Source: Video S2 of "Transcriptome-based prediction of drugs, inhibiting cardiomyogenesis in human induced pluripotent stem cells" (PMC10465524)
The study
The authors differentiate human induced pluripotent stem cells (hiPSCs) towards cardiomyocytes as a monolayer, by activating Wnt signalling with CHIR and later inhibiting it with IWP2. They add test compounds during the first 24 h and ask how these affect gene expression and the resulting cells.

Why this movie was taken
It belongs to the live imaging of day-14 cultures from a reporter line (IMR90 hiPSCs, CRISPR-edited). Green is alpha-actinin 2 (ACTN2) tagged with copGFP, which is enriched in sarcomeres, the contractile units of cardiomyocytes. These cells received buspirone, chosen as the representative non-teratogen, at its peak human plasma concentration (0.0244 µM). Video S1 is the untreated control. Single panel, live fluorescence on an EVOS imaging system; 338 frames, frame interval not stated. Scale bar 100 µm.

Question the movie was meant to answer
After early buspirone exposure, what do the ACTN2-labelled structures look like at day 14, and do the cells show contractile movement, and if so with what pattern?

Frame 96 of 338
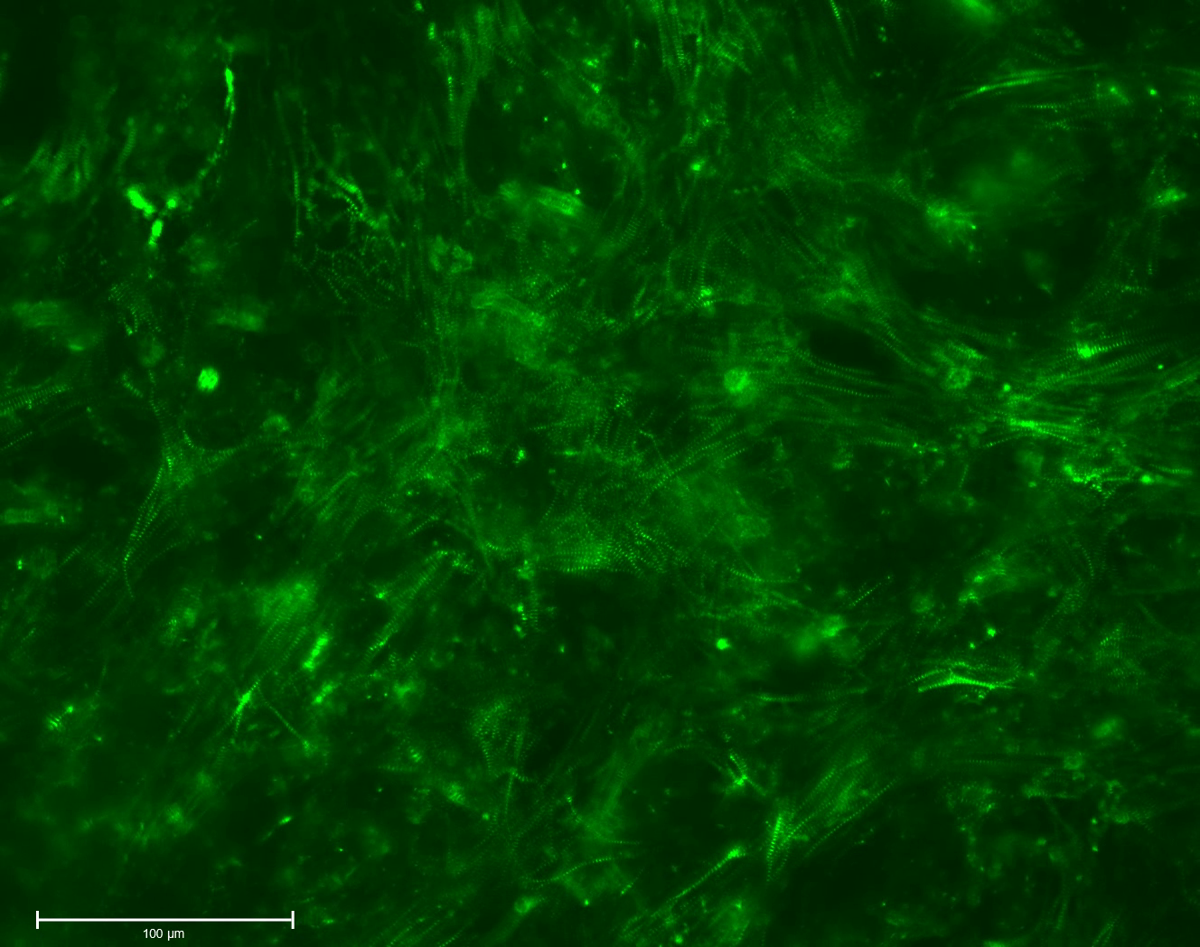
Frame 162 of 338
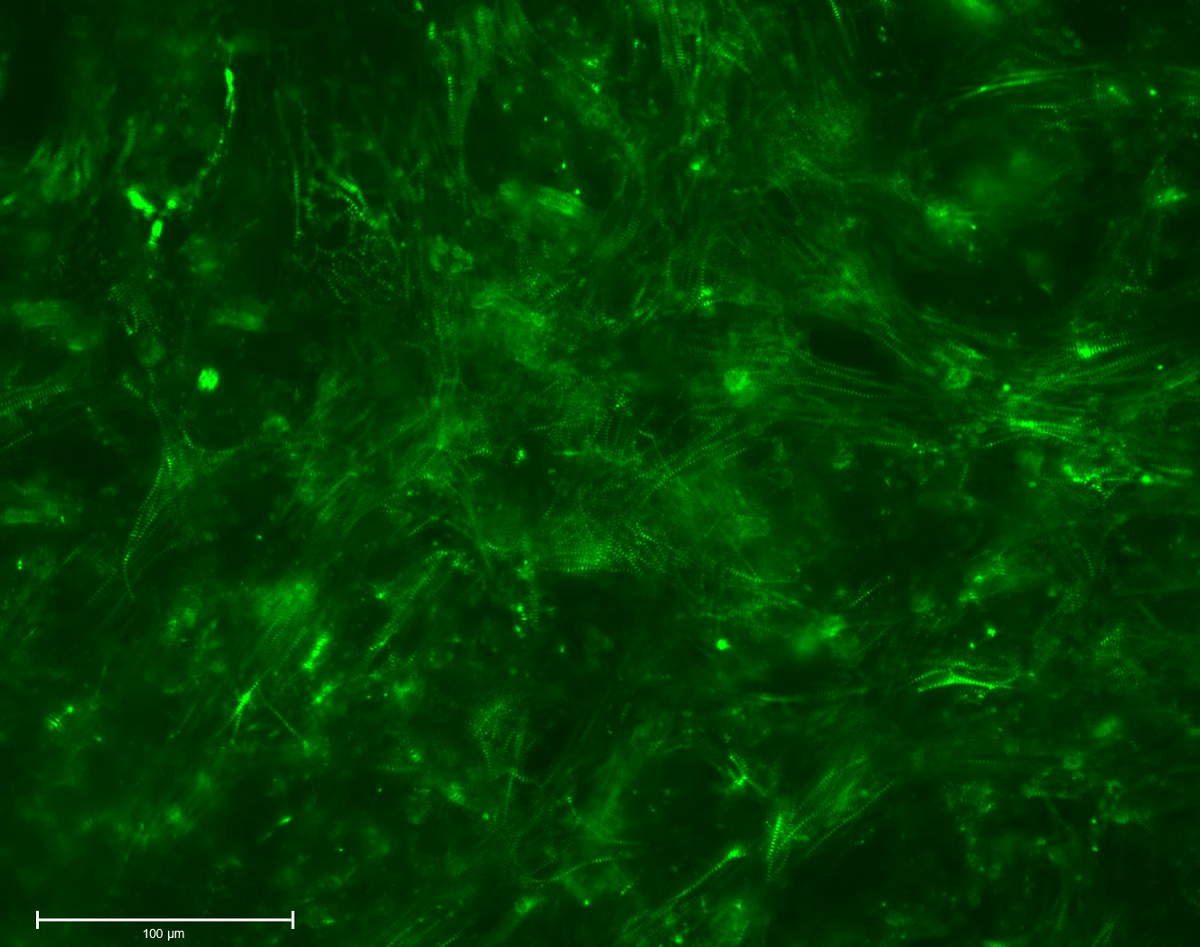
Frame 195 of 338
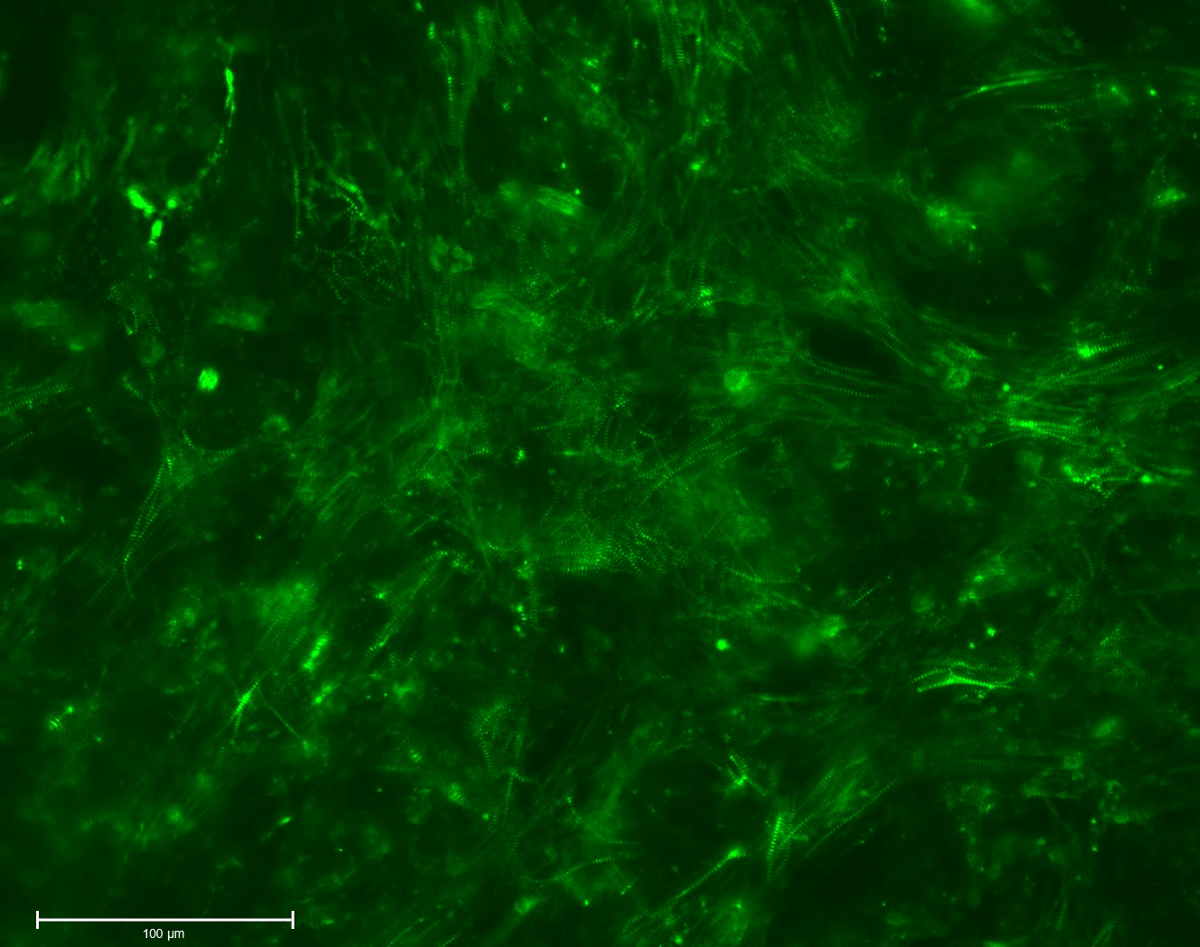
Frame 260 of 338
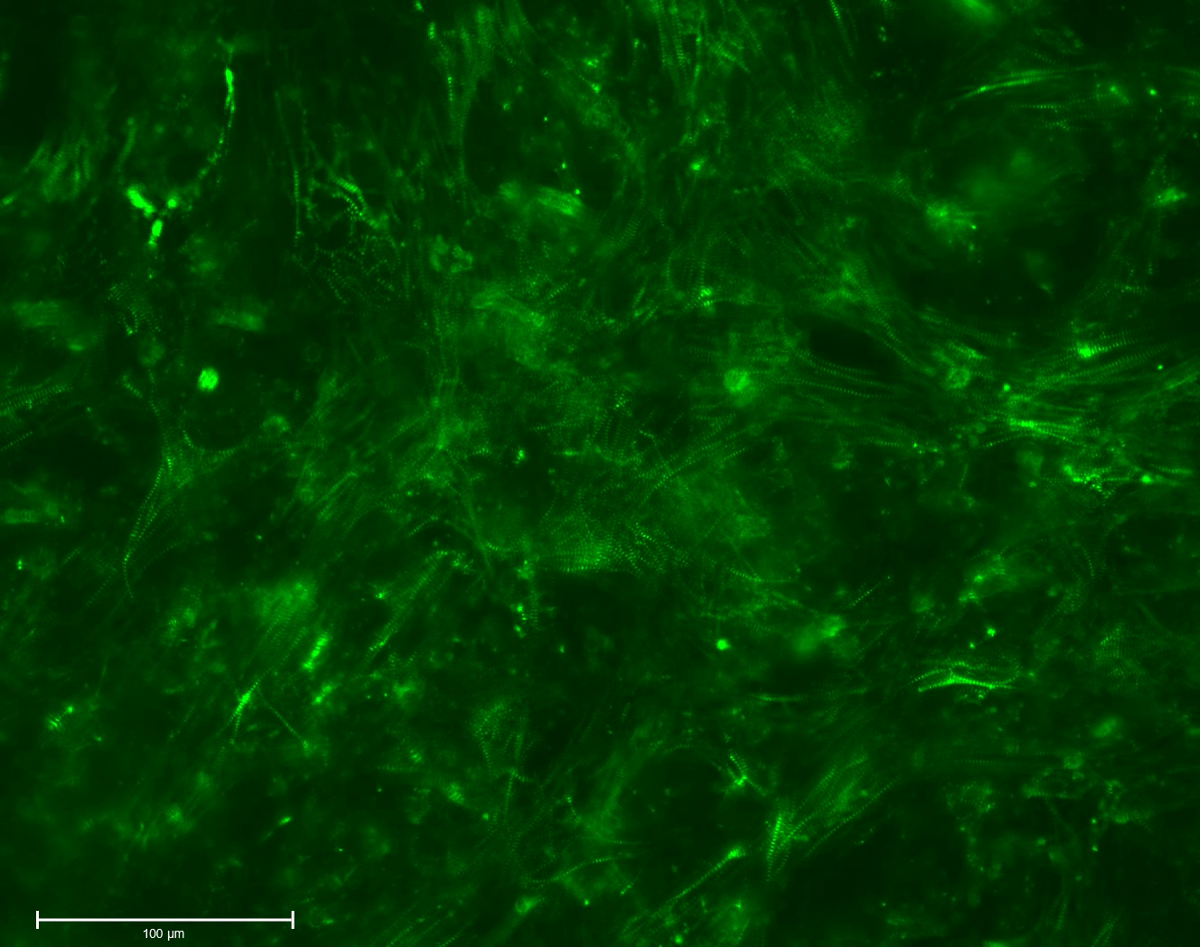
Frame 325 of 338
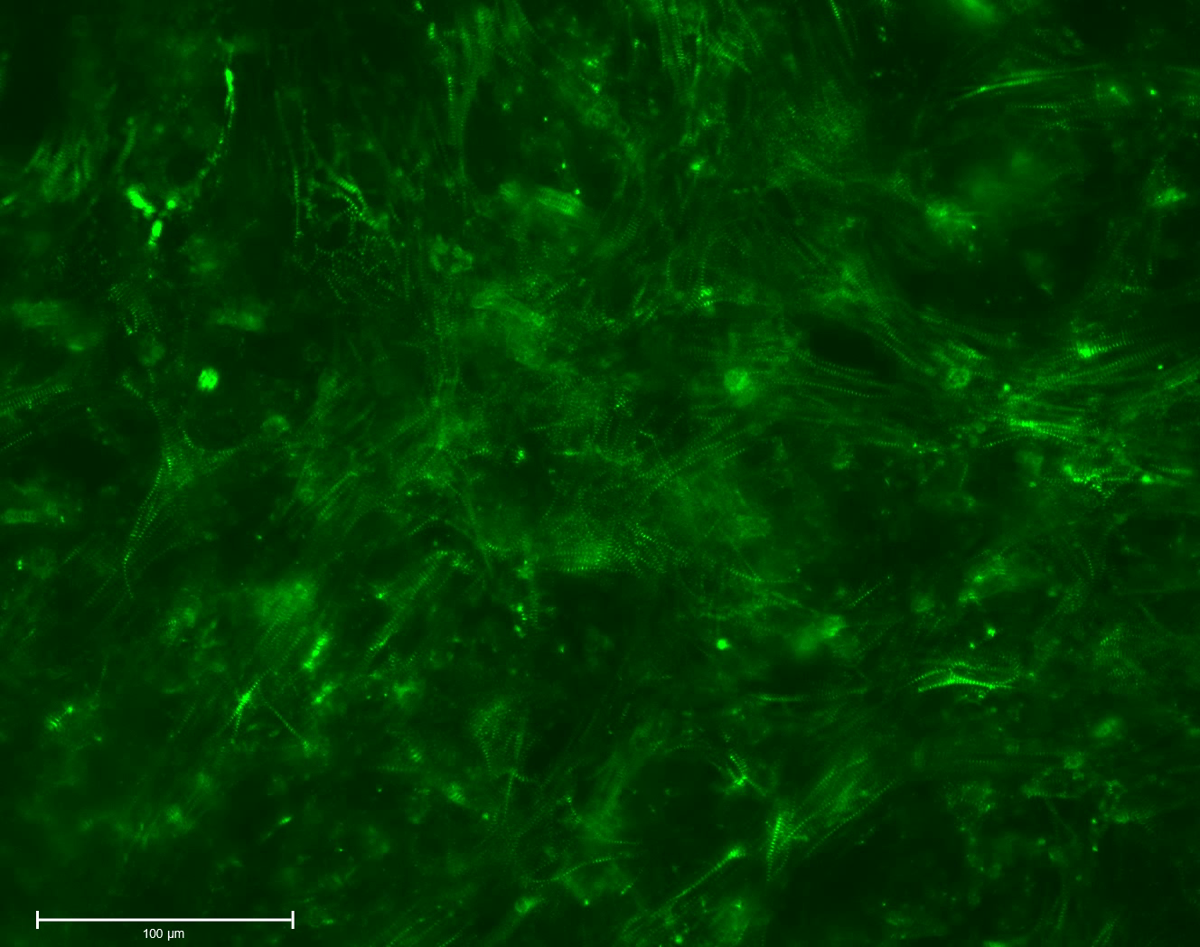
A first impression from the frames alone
One sarcomere gap overshoots its resting length at every release. Seen: the earlier measurements put one Z-disc gap at about 1.9 µm at rest, briefly reaching about 2.0–2.5 µm as the cell lets go, in each of nine beats measured. The kymograph through this cell shows a matching excursion past the rest position at every release, followed by settling. Known: single sarcomeres can pop late in contraction in patterned hiPSC cardiomyocytes (PMC13574337). Inference: the same weak sarcomere yields each beat and recovers. A stable weak link differs from random popping and could mark a local lack of thick filament or titin. A neighbour still pulling after this cell has relaxed is the main alternative.

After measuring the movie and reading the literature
The same sarcomeres overstretch at every heartbeat release
In one lab-grown human heart muscle cell, the same sarcomere (contractile unit) sprang past its resting length as the cell relaxed in all ten beats, while the sarcomeres further along the same cell were still shortened.

What is untested comes first. This movie has no calcium, force or myosin signal and is one focal plane, so the cause of the overshoot cannot be decided here. The order in which sarcomeres let go is suggestive, not proven.

What is seen is solid in one cell. Heart muscle cells shorten because chains of sarcomeres pull in series. In the forked cell one gap between Z-discs measures about 1.6 µm at rest and reaches 1.78-2.12 µm at release in 10 of 10 beats; a second band on the same discs agrees. Rest noise is below 0.02 µm, the gap is visible by eye, and frames are not repeated. The kymograph given with the finding shows a different thing, the whole band swinging sideways.

At the moment of overshoot, the right-hand segment is still short and the whole tracked chain is below rest in 10 of 10 beats, in both bands. So in this cell length is redistributed between early and late releasing sarcomeres, and simple external stretch fits poorly. The weak-link idea is partly supported: the site is fixed, but a neighbouring gap overshoots too. A sarcomere that merely releases early would look the same.

Does release travel? Timed by when each gap rises through rest, the neighbour is later in 6 of 6 scorable beats in one band of the forked cell and 4 of 5 in the other, 6 of 6 for the first fan pair, 3 of 5 (two ties) for the next, and 7 of 7 in the fibre by the hole. Against this, many beats were unscorable, peak times in the forked cell were ordered in only 3 of 10 beats, and gaps were chosen afterwards. In the fibre by the hole the chain is longer than rest in 6 of 9 beats, so outside stretch or tracking error may explain it.

The behaviour appears in 3 of 8 tracked fibres here. In the untreated control, 2 of 7 fibres have gaps 10-26% over rest, some throughout contraction. A drug effect is unsupported.

The paper plots beat rate and durations only; the supplementary figures opened show genes. Overextension late in contraction is already published in reporter hiPSC-cardiomyocytes, as is the give of a few sarcomeres in relaxing myofibrils. What remains is the fixed site in an unpatterned monolayer, with a tentative order. Faster 3D imaging with calcium, then myosin and titin staining of the same fibre, would decide.

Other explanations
1) Structurally weak sarcomere (reader's inference). About 30% as contributor, 10% alone. For: fixed site; serial correlation 0.25-0.41 against mutual -0.08 to 0.06. Against: more than one gap overshoots. Untested: no staining.
2) Purely random popping, below 5% in the forked cell: 10/10 beats at one site. Other cells: not tested statistically.
3) External stretch by another cell. About 10% in the forked cell (chain below rest 10/10, both bands), but a live rival in hole_b (chain above rest 6/9) and partly in the fan. For: the band also swings sideways past rest.
4) Tilt, focus or bending, about 8%. Not testable in 2D. Tilt only shortens a projected gap, so about 30 degrees of local tilt at rest, lost at release, would be needed.
5) Tracking or compression artefact: below 3% for the main gap (by eye, two bands); substantial for large amplitudes in hole_b and for isolated gaps elsewhere.
6) Buspirone effect: unsupported; similar gaps in the control, but one movie each.

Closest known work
Nearest: PMC13574337 (opened), ACTN2-Citrine hiPSC-cardiomyocytes on patterned gels. Same: single sarcomeres extend far past rest, mostly at the end of contraction, while neighbours still contract; popping defined as over 0.25 µm, and the lower-band peak here averages about 0.3 µm. They report mixed static and stochastic heterogeneity, more static on stiff substrates, with independence not rejected in 47-49% of lines and clustering in the rest. Left as possibly new: one site popping in 10/10 beats, and a tentative local order, in a dense unpatterned monolayer.
PMC7932984 (opened): in isolated cardiac myofibrils fast relaxation begins when a few weaker sarcomeres rapidly lengthen ('give'), then inter-sarcomere dynamics dominate. Differs: skinned, imposed calcium removal.
PMC13542557 (opened): length redistribution between neighbouring sarcomeres in heated neonatal rat cells; not ordinary beats.
PMC6597731 (abstract only): lengthening waves in spontaneous oscillatory contraction.
PMC10355805, PMC4692490: could not be opened.

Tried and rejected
Optical-flow strain map: failed validation (3-4% at a gap measured at about 17%), unused. Tracking near maximum contraction (lags -20 to -18) jumps between discs; values above 60% are such jumps. diag, spindleL and spike gave mostly contraction-phase or jumping signals; hole_a none; right_up one early candidate; tri_arm seen only as a kymograph. Peak-time order in the forked cell: failed (3/10). 'Chain never exceeds rest' was too strong: it holds at the overshoot frame, but small positive values and one beat with tracking errors occur at other frames.

